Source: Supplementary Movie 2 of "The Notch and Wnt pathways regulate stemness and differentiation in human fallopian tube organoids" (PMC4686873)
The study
The authors isolate epithelial cells from healthy human fallopian tubes removed in surgery for benign disease, grow them first in 2D and then in 3D Matrigel with growth factors and inhibitors (including Wnt3A, RSPO1, EGF, FGF10, noggin, a ROCK inhibitor and a TGF-β receptor kinase inhibitor), and study growth and differentiation in these cultures.

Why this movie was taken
It follows a freshly seeded epithelial cell suspension in Matrigel by live imaging, to look at how 3D cultures begin. Single panel, greyscale transmitted light, no fluorescent marker; no drug comparison is mentioned. Red asterisks were added by the authors to mark tiny cell clusters; larger cell aggregates are also present in the suspension. The caption says 72 h, but the printed clock appears to run from about 00:10 to 138:55 (h:min), so the true duration is unsure. Scale bar lower left, apparently about 63 µm (label hard to read).

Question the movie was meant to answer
Do spheroids form, and if so, from which starting objects and by aggregation or by growth?

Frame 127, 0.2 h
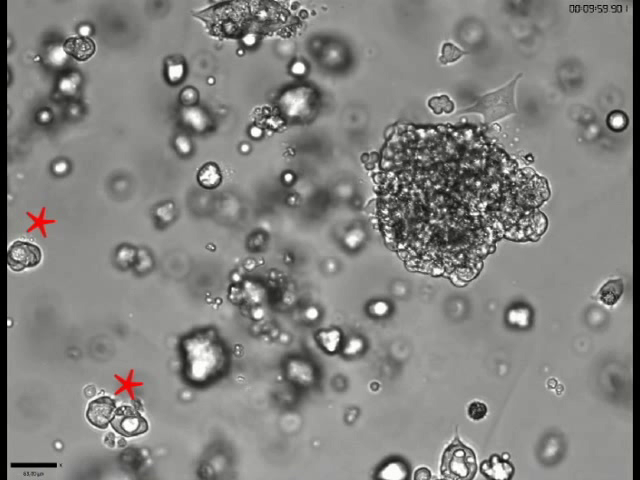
The human fallopian tube is lined by a single-layered epithelium of secretory and ciliated cells. Here that epithelium has been reduced to cells and fragments and placed in Matrigel, whose laminin-rich matrix gives cells a basal surface to polarise against. Wnt3A, RSPO1, EGF and FGF10 supply growth and stem-cell signals, noggin and the TGF-β receptor inhibitor hold back BMP and TGF-β signalling that can favour arrest or differentiation, and the ROCK inhibitor helps dissociated cells survive. In other epithelia, such cells can proliferate, polarise and open a lumen. The test is whether spheroids arise here by division within small units or by cells migrating together.

At about 10 minutes the culture is a heterogeneous suspension with no clear organised spheroid. The asterisked clusters seem to hold only a few cells each; one contains a rounded clear space, possibly a vacuole rather than a lumen. The large aggregate, over 200 µm across, is dense and cobbled at its edge, so it probably arrived as an undissociated clump rather than grew here. Beside it a cell has already spread into thin processes, perhaps stromal or a flattened epithelial cell. Granular, fragmented bodies elsewhere are probably cells dying after dissociation. Blurred cells lie at other depths, so apparent neighbours may not touch.

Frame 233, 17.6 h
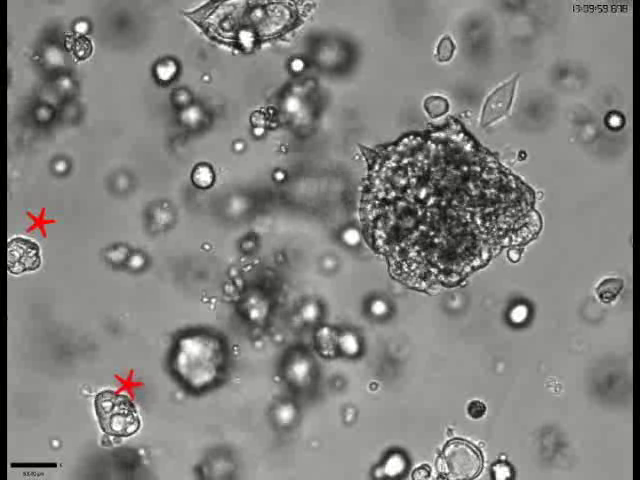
Over these 17 hours the cells mainly reseal contacts and organise within units they already occupy. In the lower asterisked cluster, two touching bodies stay distinct to about 6 h, close on each other from 7 h while a cleft persists past 9 h, and share one smooth outline only by about 13–15 h, now around several clear spaces. The four-lobed cluster above the large aggregate also rounds into one body. Cadherin adhesion and cortical remodelling probably drive this compaction; it joins immediate neighbours, and no distant clusters converge.

The large aggregate smooths its cobbled rim and draws in its side lobes, but barely enlarges. A three-cell cluster lying beside its shoulder makes contact by about 4 h, and by 9 h one pointed cell stands anchored on the rim in its place, so the spike is an adhering neighbour rather than an outgrowth, a first local aggregation. The teardrop-shaped body at the lower edge becomes a thin-walled ring around one clear space by 9 h, and the upper fragment clears into chambers. These are probably lumens filling by ion-driven water transport, though large vacuoles remain possible. The spread cell narrows to a spindle without joining the aggregate. A round cell beside the ring turns into a doublet after about 15 h, a possible division, but a second cell could have emerged from behind it.

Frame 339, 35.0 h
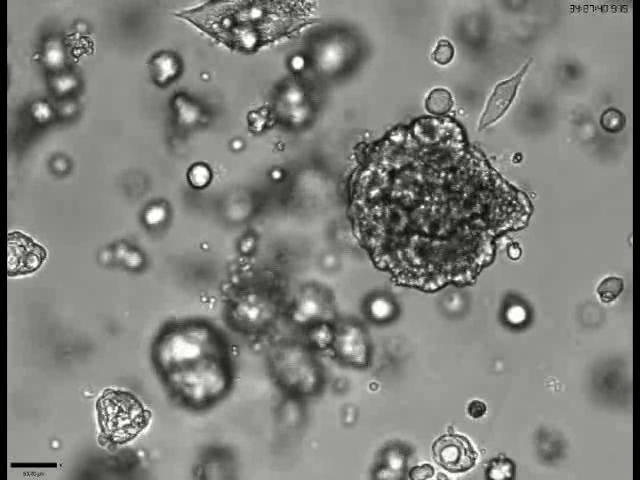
Growth is now the more visible route. The blurred body above the lower asterisked cluster enlarges steadily from roughly 85 to 115 µm across, and from about 26 h shows two bright lobes. Several smaller units beside it also swell, closing gaps by expanding rather than by migrating. Defocus makes these sizes approximate, but many rounded single cells stay unchanged over the same period. Proliferation, fluid uptake or both could drive this; no division is resolvable.

The clear spaces prove labile. The lower asterisked cluster keeps reshaping them until about 32 h, then becomes wrinkled and compact, and the upper fragment turns granular. The ring-shaped body widens until about 27 h and gains a second space, then contracts around a smaller round compartment. My earlier lumen reading was therefore too confident: vacuoles or unstable cavities fit equally well.

The large aggregate barely enlarges and scallops its rim, probably through cell rearrangement and contractility. The pointed cell anchored on its shoulder rounds down into the rim, so that local joining probably goes on to incorporation. Its top bulges toward the compacted, once four-lobed cluster until the two touch near 34–35 h, a contact made by the aggregate's change of shape rather than by cell migration. The spindle cell lengthens without joining it.

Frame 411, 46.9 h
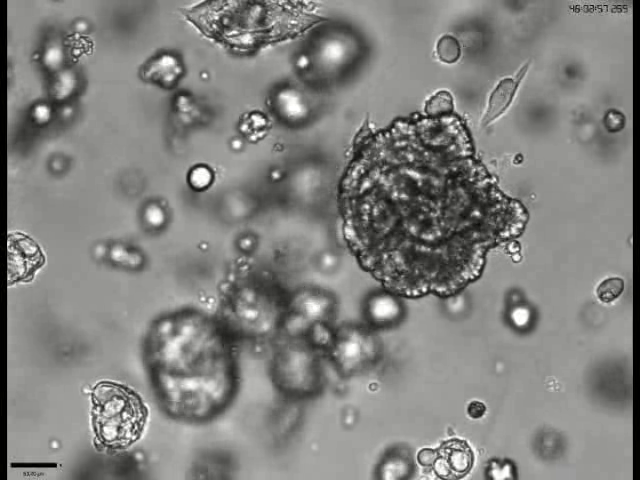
Expansion within separate units continues. The large blurred body grows steadily from about 115 by 130 µm to 135 by 165 µm, and its two bright lobes break into several patches from about 41 h, fitting more internal cells or compartments rather than one widening lumen. Defocus hides divisions, so fluid uptake could contribute. The units beside it become rounder and crowd together, but keep separate outlines.

The clear spaces are reversible: the wrinkled lower asterisked cluster reopens several, the upper fragment clears again, and the ring-shaped body subdivides into chambers. My "compact" state was therefore not an endpoint. Cycles of fluid filling and collapse are likely, in lumens or vacuoles.

Short-range contact also occurs. One cell of the doublet comes to touch the ring-shaped body. The compacted cluster that began with four lobes flattens its base against the large aggregate by about 40 h and then bulges unevenly into two parts by 45–47 h, as expected if adhesion spreads a group of several cells. The aggregate enlarges only slightly, while its rim becomes finely beaded and its side lobe narrows at the neck, suggesting surface contractility. The spindle cell shortens and thickens, still separate.

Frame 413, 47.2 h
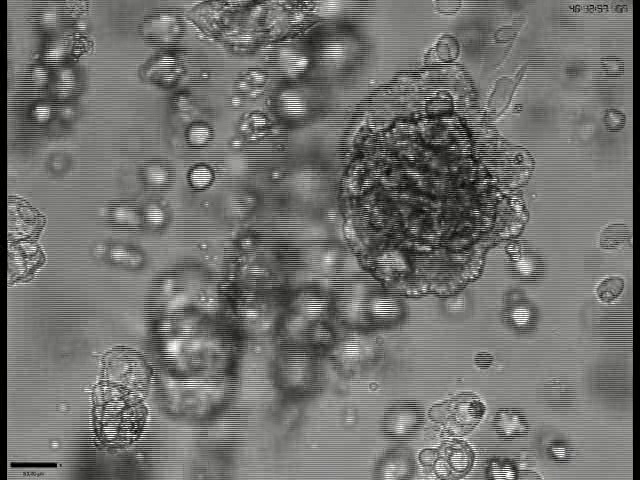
The culture shows no cell behaviour that can be trusted at this moment. Every object, from single cells to the large aggregate, appears twice with the same displacement of roughly 60 µm, because two moments are overlaid after the stage or gel shifted. The printed clock jumps from about 46 h before this frame to about 48 h after it, so recording paused and the two overlaid states may be up to about two hours apart. Cells at different depths and of different sizes would not migrate the same distance in the same direction, so this is not collective movement.

The pale envelope around the aggregate is therefore its own displaced outline, not epithelial outgrowth or sudden swelling. The paired round cells, the second spindle and the extra body against the lower asterisked cluster are likewise not evidence of division, recruitment or fusion. The aggregate's outline and the small cluster attached to it, the chambered ring-shaped body and the separate spindle all remain recognisable. The balance between growth and aggregation is unchanged, and later contacts should be judged relative to neighbouring cells.

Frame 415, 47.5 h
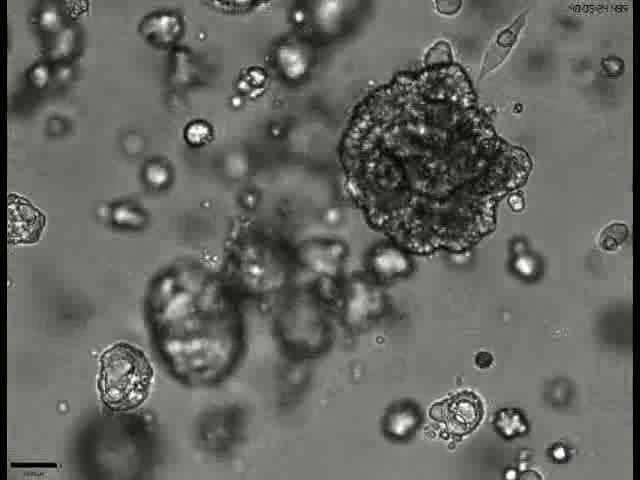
The culture comes through the displacement with its cell groups intact, and no fusion occurs across a gap of about two hours on the printed clock. Single cells, clusters and the large aggregate keep nearly the same spacing, which supports a stage or gel shift rather than migration. The aggregate again has one sharp, beaded rim with its side lobe and the small attached cluster, so the pale envelope was not outgrowth. Curved dark boundaries inside it may be folds of a retained epithelial fragment, though overlapping cell layers, or the darker illumination after the pause, would look similar.

The spindle cell is again single and close to the aggregate without visibly merging. The ring-shaped body keeps its clear chambers and adherent round cell, and the lower asterisked cluster still holds several clear spaces, so these small units survived the disturbance. The large, patchy blurred body is about 135 by 175 µm; any gain over two hours is too small to separate from the defocus. The dark body below the asterisked cluster, previously cut off by the field edge, is now more fully in view through the shift; it has not formed here.

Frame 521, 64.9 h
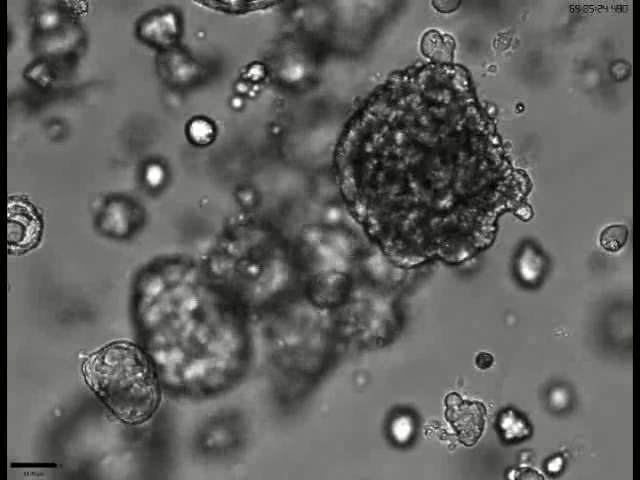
Growth within small units is now better supported, because the lower asterisked cluster enlarges in sharp focus, from roughly 75 by 95 µm to 105 by 115 µm. It becomes a smooth ovoid with a textured interior, which suggests added cells, although fluid uptake may contribute. The large blurred body also expands, to about 165 by 200 µm, with a finer internal mosaic. Expansion brings these two neighbours to overlap in projection, but both keep their outlines, so fusion is not shown.

Fates diverge elsewhere. The spindle cell breaks into beads by 50 h and leaves granular remnants, probably by death, so it never joined the aggregate. The ring-shaped body loses its chambers after about 56 h and collapses into a granular mass.

The aggregate enlarges slightly and gains a smoother, paler margin on one side. Its internal dark curves fade by 50 h, weakening my retained-fold reading. The small compacted cluster on its top is already uneven at 47–50 h, rounds by about 58 h, then flattens into two clear lobes by 62 h; because it began as several cells, these lobes show shape change and are not evidence of division. A small cell beside the side lobe makes contact with it by about 58 h.

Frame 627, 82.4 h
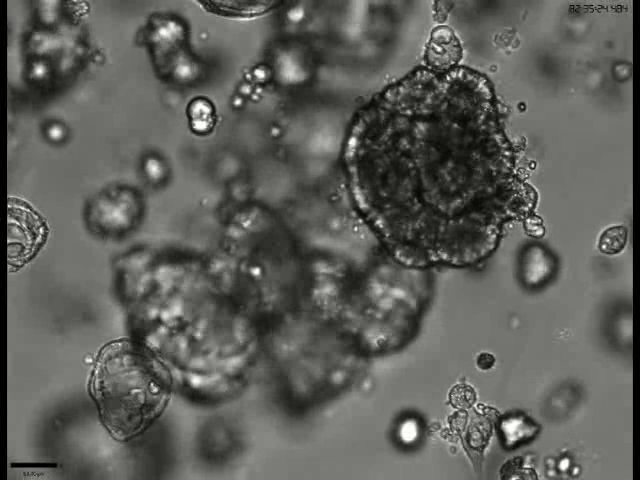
Several units now shift from simple swelling to epithelial shaping. The lower asterisked cluster clears its textured interior by about 74 h and becomes a thin-walled sac of roughly 115 by 140 µm, so fluid-filled space probably drives much of its growth and my added-cells reading is weakened. The large blurred body broadens to about 200 µm and loses its smooth oval, as a side lobe and curved streaks appear; uneven proliferation or folding of an internal sheet could cause this. Its neighbours also expand, and they overlap without a clear merger.

The aggregate barely widens, but its pale margin becomes a continuous, radially striped band, probably columnar cells, and dark internal curves return, reviving the fold interpretation.

A bright round cell or tiny cluster, still until about 75 h, turns irregular and starts to travel, moving about 15 µm while fixed neighbours stay put. It is two-lobed by 82 h; division is possible, but the change of shape could equally belong to its movement. The collapsed ring-shaped body separates into rounded cells and one with a long process, so its collapse was not uniform death. Two touching clusters in the upper field join outlines, a local contact only.

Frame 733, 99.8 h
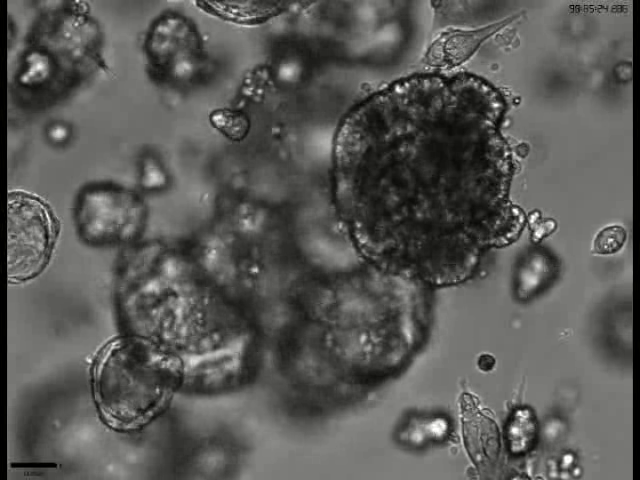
Several units now round up into walled, cyst-like bodies, as expected if epithelial cells polarise around fluid under tension. The lower asterisked sac hardly enlarges but becomes rounder from about 91 h and gains a double-contoured wall, and the left-edge sac expands in sharp focus with a similar wall. The large blurred body absorbs its side lobe by 94 h and develops a straight internal band, possibly a folded sheet. Among its neighbours, crowded lobes come to share one broad outline by 99.8 h; local fusion is plausible, but overlap through expansion remains possible.

The aggregate widens slightly while its side lobe rounds into a bud. Its internal curves fade again by 91 h, so they are unreliable evidence for folds. The small cluster at its top spreads from 85 h and polarises into a spindle-shaped unit pointing away, with an internal boundary by 99.8 h that suggests at least two cells; this argues against incorporation.

The two-lobed bright unit proves motile. It travels a further 35–40 µm through the gel to the edge of a stationary beaded group, leaves a faint empty outline at its former site, and rounds up again on the way near 90–95 h, so its two lobes were not a stable pair of daughters. Migration therefore does occur, in this one unit. Another bright body elongates into lobes after 94 h, possibly by division.

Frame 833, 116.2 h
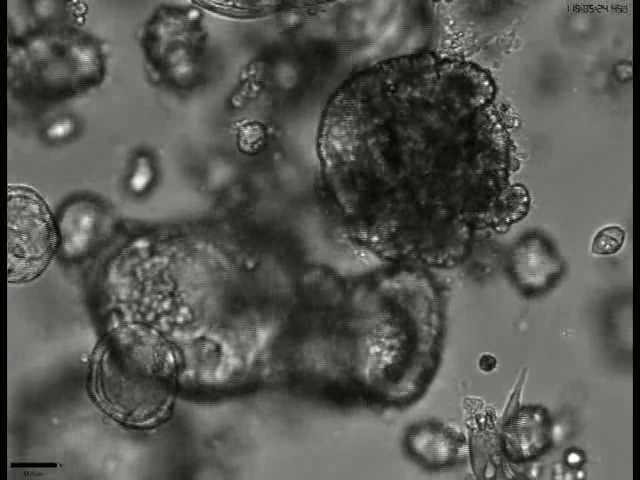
The large body now joins its expanding neighbours, so growth appears to lead into local fusion. From about 105 h the gap between them narrows, and by 110.8 h one continuous border surrounds a body roughly 460 µm wide. Local fusion is now more likely than overlap, although a shared lumen is not shown. Inside, the straight band gives way to curved walls and a cluster of roughly 10 µm beads, probably cell surfaces seen face-on or cells shed into a lumen. The opposite end develops a crescent-shaped wall, fitting a folded epithelium.

The aggregate moves about 20 µm away from this growing mass while nearby single cells stay put, so it was probably pushed. It widens by about 20 µm as its pale side domes outward. The small cluster touching its side lobe shrinks into the lobe between about 115 and 116 h, leaving a smooth bulging rim and no debris, so it was probably incorporated. The polarised cluster at its top breaks into granules between 105 and 111 h, probably dying. The migrating bright unit overlaps the beaded group at about 102–107 h, then moves away again, a contact without joining. The small cluster beside the large body contracts abruptly after 108 h, whereas the lower asterisked sac stays separate and expands only modestly, to about 130 by 145 µm.

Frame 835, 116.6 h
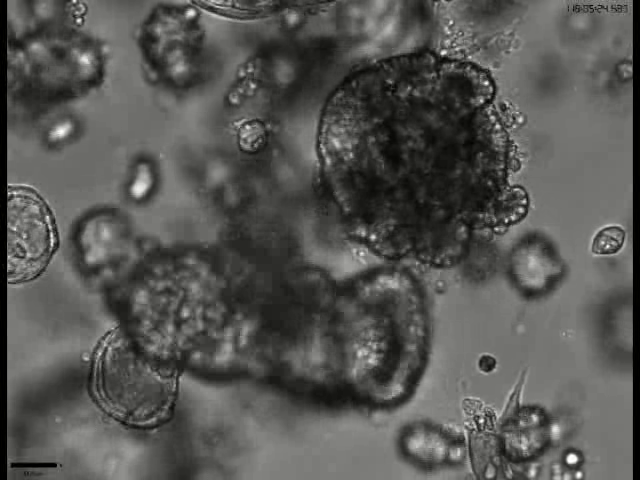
The large fused body abruptly deflates at its main lobe, from roughly 245 to 190 µm tall within about half an hour. That is too fast for cell loss or reversed growth, so fluid probably escaped through a breach in the epithelium, perhaps helped by actomyosin contraction. No tear is visible. The wall and its cells then occupy less space, and the smooth interior gives way to a dense, dark-bordered mosaic. Much of this body's earlier expansion was therefore probably pressurised fluid, alongside any proliferation.

The opposite, crescent-walled end is drawn inward by about 20 µm, and the small body on the other side is pulled toward the shrinking lobe, while single cells nearby and the aggregate barely move. This rules out a stage shift and shows mechanical coupling, which strengthens the fusion reading; a shared lumen is possible but unproven. The lower asterisked sac keeps its size and position, so the collapse is local, though the contracted lobe now obscures part of its wall.

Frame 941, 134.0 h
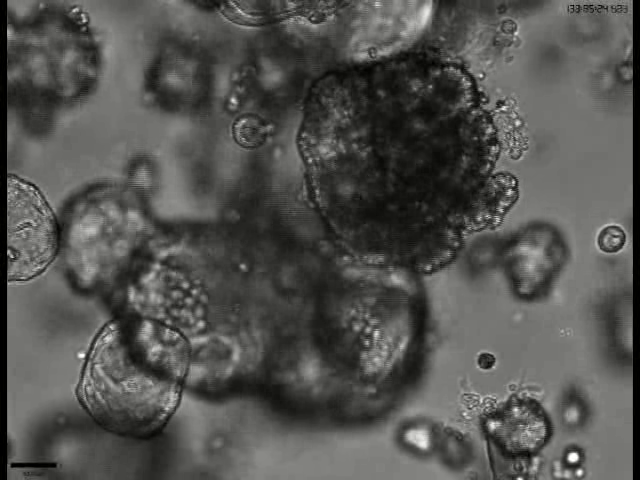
The fused body finishes deflating and then refills, as expected if its epithelium reseals and resumes ion-driven fluid transport. Both ends are smallest at about 119–122 h, then expand together until the main lobe regains about 250 µm by 134 h. This joint cycle strengthens the shared-lumen reading, although mechanical coupling alone remains possible. Bead-like patches return in both ends, probably cells seen face-on.

The left-edge sac also shrinks by 119.5 h and reinflates gradually, so collapse and recovery is not unique to the fused body. The lower asterisked sac instead grows to about 160 by 170 µm; its complete outline crosses the refilling lobe, indicating overlap in depth rather than fusion. The small body beside that lobe widens to about 125 µm, from fluid, division or both.

The aggregate loses its smooth striped dome after about 122 h, becoming more scalloped without clear growth, probably through contraction or rearrangement. The lower spindle-like cell largely fragments, probably dying.

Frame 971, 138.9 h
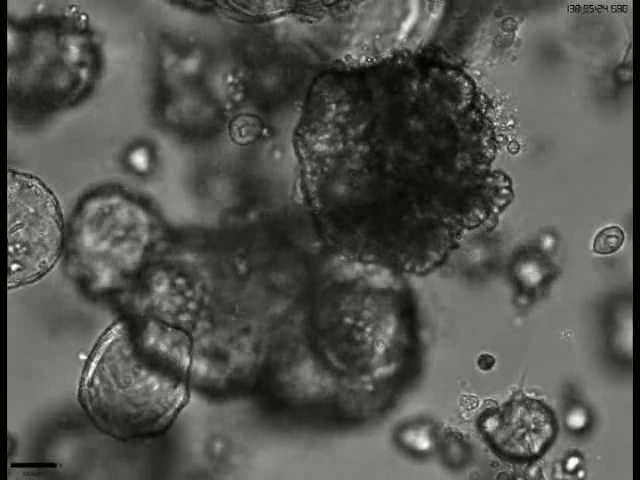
The culture ends with fluid-filled epithelial cysts in different phases of filling. Refilling of the fused body stalls: its main lobe narrows by roughly 10 µm around 136 h, and its beaded patches become smaller and less distinct, probably through slight fluid loss or focus drift. The left-edge sac still expands by about 10 µm, while the lower asterisked sac holds its size with a clearer double wall.

Smaller units diverge. The cluster beside the aggregate's side lobe shrinks and breaks into lobes between about 136.5 and 138 h, from collapse or cell death. The cluster among granular remnants near the lower edge instead rounds up from about 95 to 110 µm and shows a radial interior, perhaps cells polarising around a small lumen.

The granular remnants beside the aggregate scatter, and the aggregate itself does not grow. Overall, spheroids arose mainly by expansion of small clusters, with local fusion following growth; divisions remained unresolved.

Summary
Fallopian tube epithelial cells in Matrigel, supplied with growth signals and protected from dissociation-induced death, rebuild walled, fluid-filled cysts from small surviving groups. Over the first 18 h, neighbouring cells reseal contacts and compact; the lower asterisked cluster has one smooth outline by about 13–15 h. Clear spaces then open and close until about 47 h, so early cavities are unstable. A large blurred mass enlarges steadily from the first day. The lower asterisked cluster becomes a smooth ovoid by 65 h, a thin-walled sac by 74–82 h and a rounder, double-walled cyst by 100 h. The upper asterisked cluster, at the left edge, follows a similar course. The large mass appears to fuse with adjacent units at 105–111 h, deflates abruptly near 116.5 h and refills by 134 h. Fluid pressure, probably from ion-driven transport, therefore contributes much of the volume. The large aggregate smooths, takes in small neighbours and buds, enlarging modestly. Many single cells stay small, and some spindle cells fragment. Recording pauses for about two hours near 46–48 h, with a uniform shift of the whole field.

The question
Spheroids form, mainly by expansion of small units; the movie answers this partly. Both asterisked clusters are a few cells across at 0.2 h. The lower one grows from about 85 µm to 160 by 170 µm at 138.9 h, and the upper from about 45 µm to 165 µm tall, with no distant cells migrating in (46.9, 64.9 and 116.2 h frames). Aggregation is local: touching cells compact early, a three-cell cluster beside the aggregate probably joins its rim by 35 h, another small cluster probably enters its side lobe at 115–116 h, and expanded neighbours probably fuse by 116.2 h. One small bright unit does migrate tens of micrometres from about 76 h, but touches a neighbouring group without joining it. The large aggregate goes only from about 250 by 230 to 305 by 310 µm, without becoming a clear cyst. Unresolved divisions leave proliferation and fluid filling inseparable, and single-cell origin is not shown.

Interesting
The fused body loses about 55 µm of height within half an hour near 116.5 h, then refills together with its opposite end, and the separate left-edge sac also collapses by 119.5 h and recovers. This suggests epithelial rupture, resealing and perhaps a shared lumen in the fused body. I am fairly confident of fluid loss, less so of a shared lumen. Luminal dye, membrane imaging and blocking CFTR or Na/K-ATPase would test it.

Cavities in small clusters open and collapse before a stable sac appears. Polarity and tight junctions may need to mature before fluid is retained, but early cavities could be vacuoles. Confidence is moderate for reversibility, low for mechanism. Live ZO-1 and apical markers would distinguish these.

The large aggregate gains a radially striped margin by 82 h, yet loses it after 122 h and expands proportionally less than the small clusters. Crowding, poor nutrient access or more differentiated cells could limit it. Confidence is low, since defocus and overlap affect the margin. Size-sorted seeding with EdU, PAX8 and acetylated tubulin staining would test this.

